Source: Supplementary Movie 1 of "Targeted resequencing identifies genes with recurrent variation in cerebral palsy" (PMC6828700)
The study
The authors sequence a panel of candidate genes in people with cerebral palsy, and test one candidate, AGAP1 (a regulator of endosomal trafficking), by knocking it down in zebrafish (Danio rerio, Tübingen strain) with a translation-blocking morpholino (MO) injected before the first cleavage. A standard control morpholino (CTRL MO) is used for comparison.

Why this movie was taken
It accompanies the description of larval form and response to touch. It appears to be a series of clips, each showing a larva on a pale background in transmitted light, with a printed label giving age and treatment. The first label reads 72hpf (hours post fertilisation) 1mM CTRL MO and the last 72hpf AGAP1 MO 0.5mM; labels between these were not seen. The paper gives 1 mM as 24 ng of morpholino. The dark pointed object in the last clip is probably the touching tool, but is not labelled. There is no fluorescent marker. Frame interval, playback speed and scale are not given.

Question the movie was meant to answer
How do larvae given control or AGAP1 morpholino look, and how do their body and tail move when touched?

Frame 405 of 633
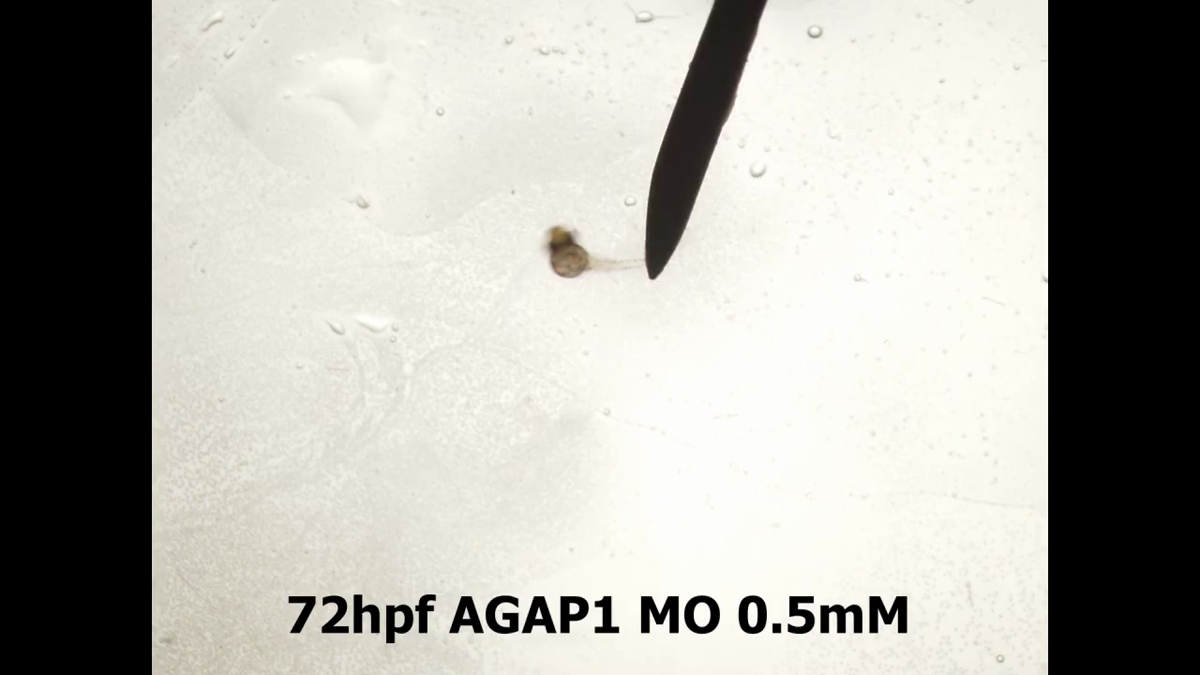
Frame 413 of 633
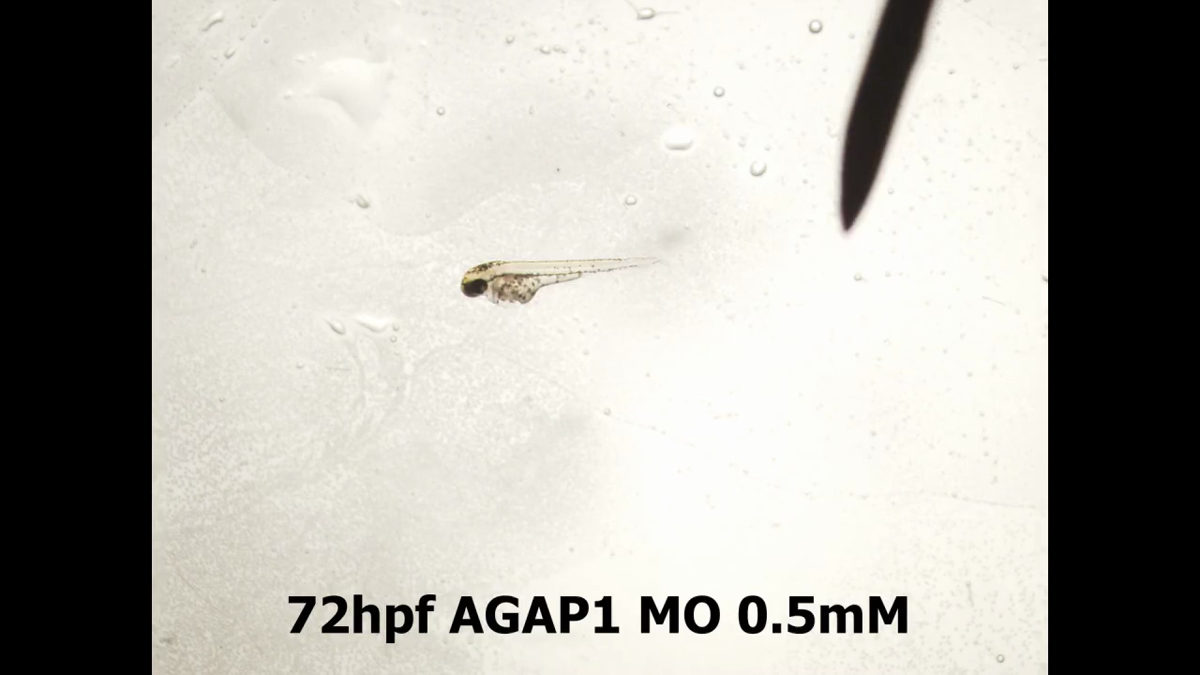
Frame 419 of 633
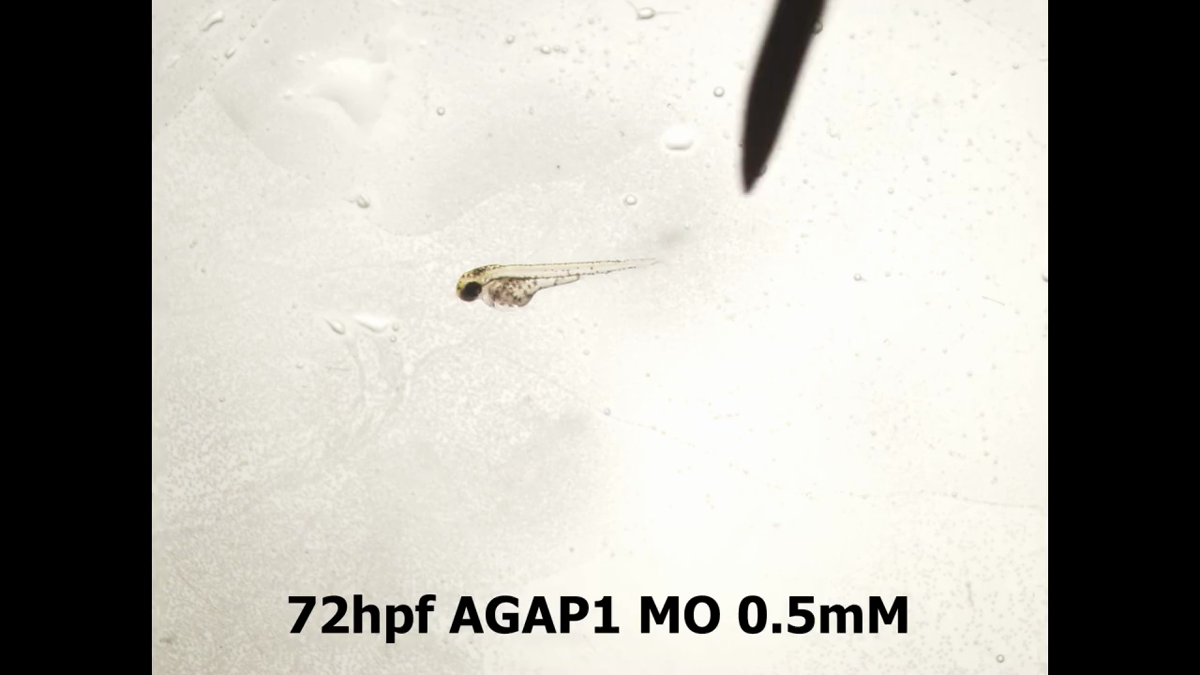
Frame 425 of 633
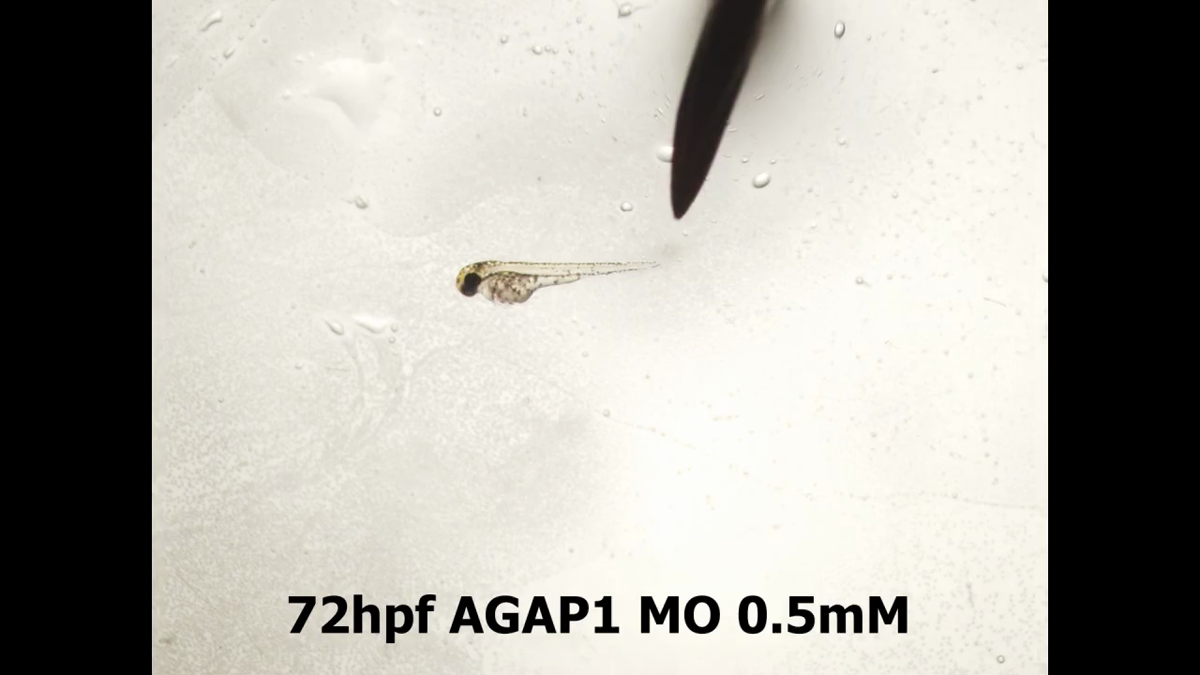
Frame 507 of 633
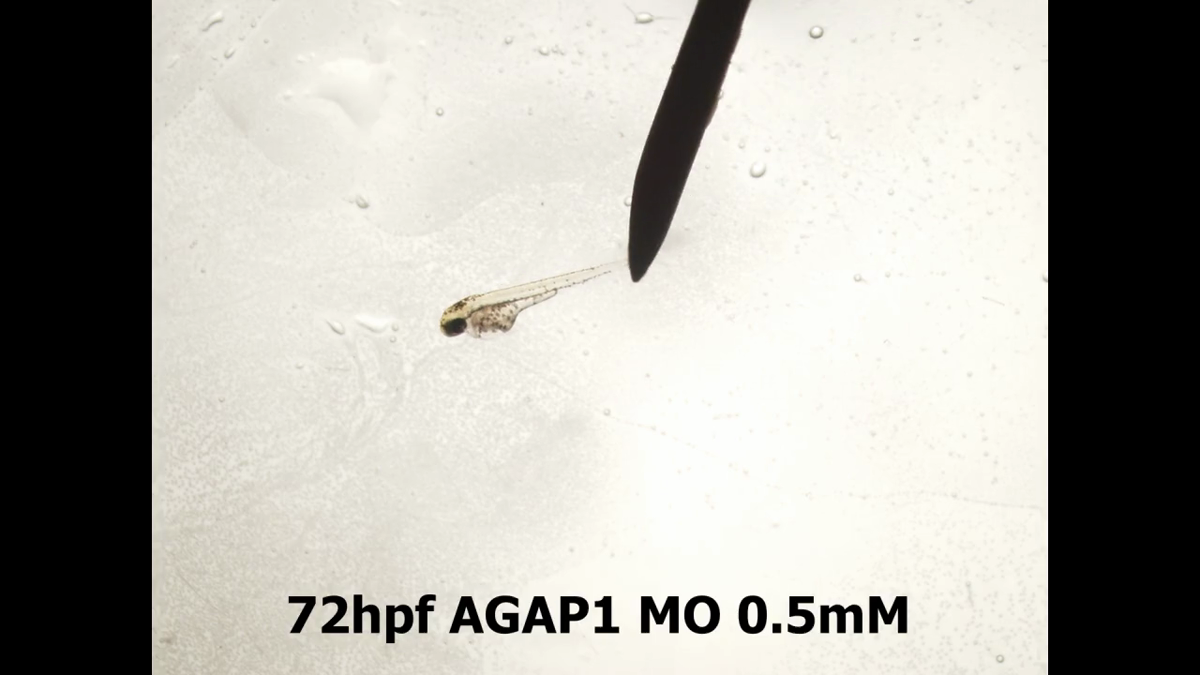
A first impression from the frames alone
Side-lying may turn the escape bend out of the dish plane, so failed travel could be partly mechanical. Seen: the larva lies on or partly on its side before each touch, and the responses give foreshortened, face-on views (405, 470, 542, 560), whereas the control was nearly upright and bent in the image plane. Known: larval trunk muscle bends the body mainly sideways. Inference: in a side-lying larva, a normal lateral bend lifts the front toward the viewer or presses it into the floor. Thrust would be misdirected and the larva would sink back nearby. This offers an alternative to a failed spinal rhythm that the earlier notes mention only briefly.

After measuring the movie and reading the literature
Side-lying fish larva bends upward when touched
One three-day-old zebrafish larva with AGAP1 knocked down lies on its side and, when touched, folds so that its front end points towards the camera instead of swimming off; in one of its four responses its tail bends in the dish plane and it still goes nowhere, so side-lying may not be the whole reason.

First, what could not be tested: no side-lying control, upright morphant, second camera or usable frame rate exists, so the cause of failed travel is open. All counts are from one AGAP1 larva with four responses and one control with one response, at different doses.

The larva does rest on its side, partly before the first two touches and almost fully before the last two. Its eyes are about 13 px apart before touch 1, against 20 px at widest, a roll of very roughly 40 degrees from side view, and nearly coincide before touches 3 and 4. The control is seen from above.

In 4 of 4 responses the body is foreshortened: its area falls by about 42-55%, while the bending control keeps its area. Sharp face-on views follow. In 3 of 4 the head is blurred, as if raised, but it is sharp at frame 469 and in response 3, and motion adds blur. A sideways trunk bend in a side-lying fish, lifting the front, fits best; upward lift is inferred. The control bends into an S in the dish plane, moves about 0.9 body length between two new images and leaves. The morphant resettles within a quarter length in 4 of 4.

Does side-lying explain the failure? One response of four speaks against. The third began almost flat on its side, yet the tail, clear of the tool, was bent in the image plane (527-545), and the larva only straightened. But the tail tip was already still from 533 to 571 while the front came down, so this may be passive settling after a stroke the frames missed. I therefore lean only modestly to weak or absent follow-on strokes. The tool lay at or near the tail tip in the other three, a further mechanical confound. Elsewhere, a group of manganese-treated larvae that float on their sides also swims, in circles.

The posture may be ordinary or a sign of delay: upright balance starts as early as 3 dpf, or by 5 dpf, and delay is common at this dose in Fig. 2, where both 72 hpf photographs are side views.

The source paper reports tail rigidity on touch and cites this movie; I found nothing on posture or plane. The supplement's zebrafish statistics and the reporting summary could not be read.

Verdict: observation confirmed in this larva; out-of-plane bending likely; mechanical cause of failed travel unproved, about one in four as main cause. It is a caution for top-view touch tests, not a new finding.

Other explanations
1. Failed travel is mainly mechanical, from side-lying: about 25%. For: 4 of 4 responses start side-lying and end with the front foreshortened; the control's response, made from an upright pose, keeps its area and travels. Against: response 3 (1 of 4); sideways-floating manganese-treated larvae (98%) are a group that also shows circular swimming (PMC4213728).
2. The tool pins or obstructs the tail: about 10% as main cause. For: tool tip at or near the tail tip during the bend in 3 of 4 responses (1, 2, 4), and the tail stays put. Against: tail clear at 475, 527 and 533 with no travel.
3. Posture and weak movement share one origin, developmental delay or poor balance: about 40% for the posture; overlaps with the main reading. Upright posture is said to begin as early as 3 dpf (PMC2941499) or by 5 dpf (PMC10006170); delay is common at 0.5 mM (Fig. 2b,c).
4. Blur or repeated frames only: under 5%; sharp face-on views at 475, 545, 557.
5. A dorsal or ventral bend: about 10%; not excluded by one view.

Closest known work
Nearest, PMC2941499 (opened): larvae begin to keep dorsal side up as early as 3 dpf and after a startle move forward upright; needs the utricular otolith. Same: age and the tie between balance and startle movement. Differs: no AGAP1, no touch from the side. What is left as new: a single AGAP1 morphant whose touch bends, made side-lying, leave the dish plane.
PMC10006170 (opened): dorsal-up posture by 5 dpf; roll corrected by a small bend; swim-bladder-deflated fish cannot recover. Differs: balance reflex, not escape.
PMC4213728 (opened): manganese-treated larvae float sideways and swim in circles with long tail bends. Differs: they travel.
PMC7481021 (opened): three-camera 3D larval fast starts and swimming. Differs: no side-lying or mutant test.
PMC10548112 (opened): AGAP1 fly ortholog; earlier locomotor impairment and smaller axon terminals. Differs: fly.
PMC6783269, PMC6449028 (abstracts only).

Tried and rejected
Counting tail strokes: impossible, a new image only about every six frames. Head sharpness as height gauge: only partly supportive, and negative at 469 and in response 3. Length of mask: threshold-dependent, kept as a rough range. More complete side-lying giving more out-of-plane bending: came out against, response 3 began nearly flat on its side but gave the clearest image-plane tail bend; response 4, equally flat, did not. Eight literature searches (29 include these) found no direct test of touch escape from a side-lying pose.

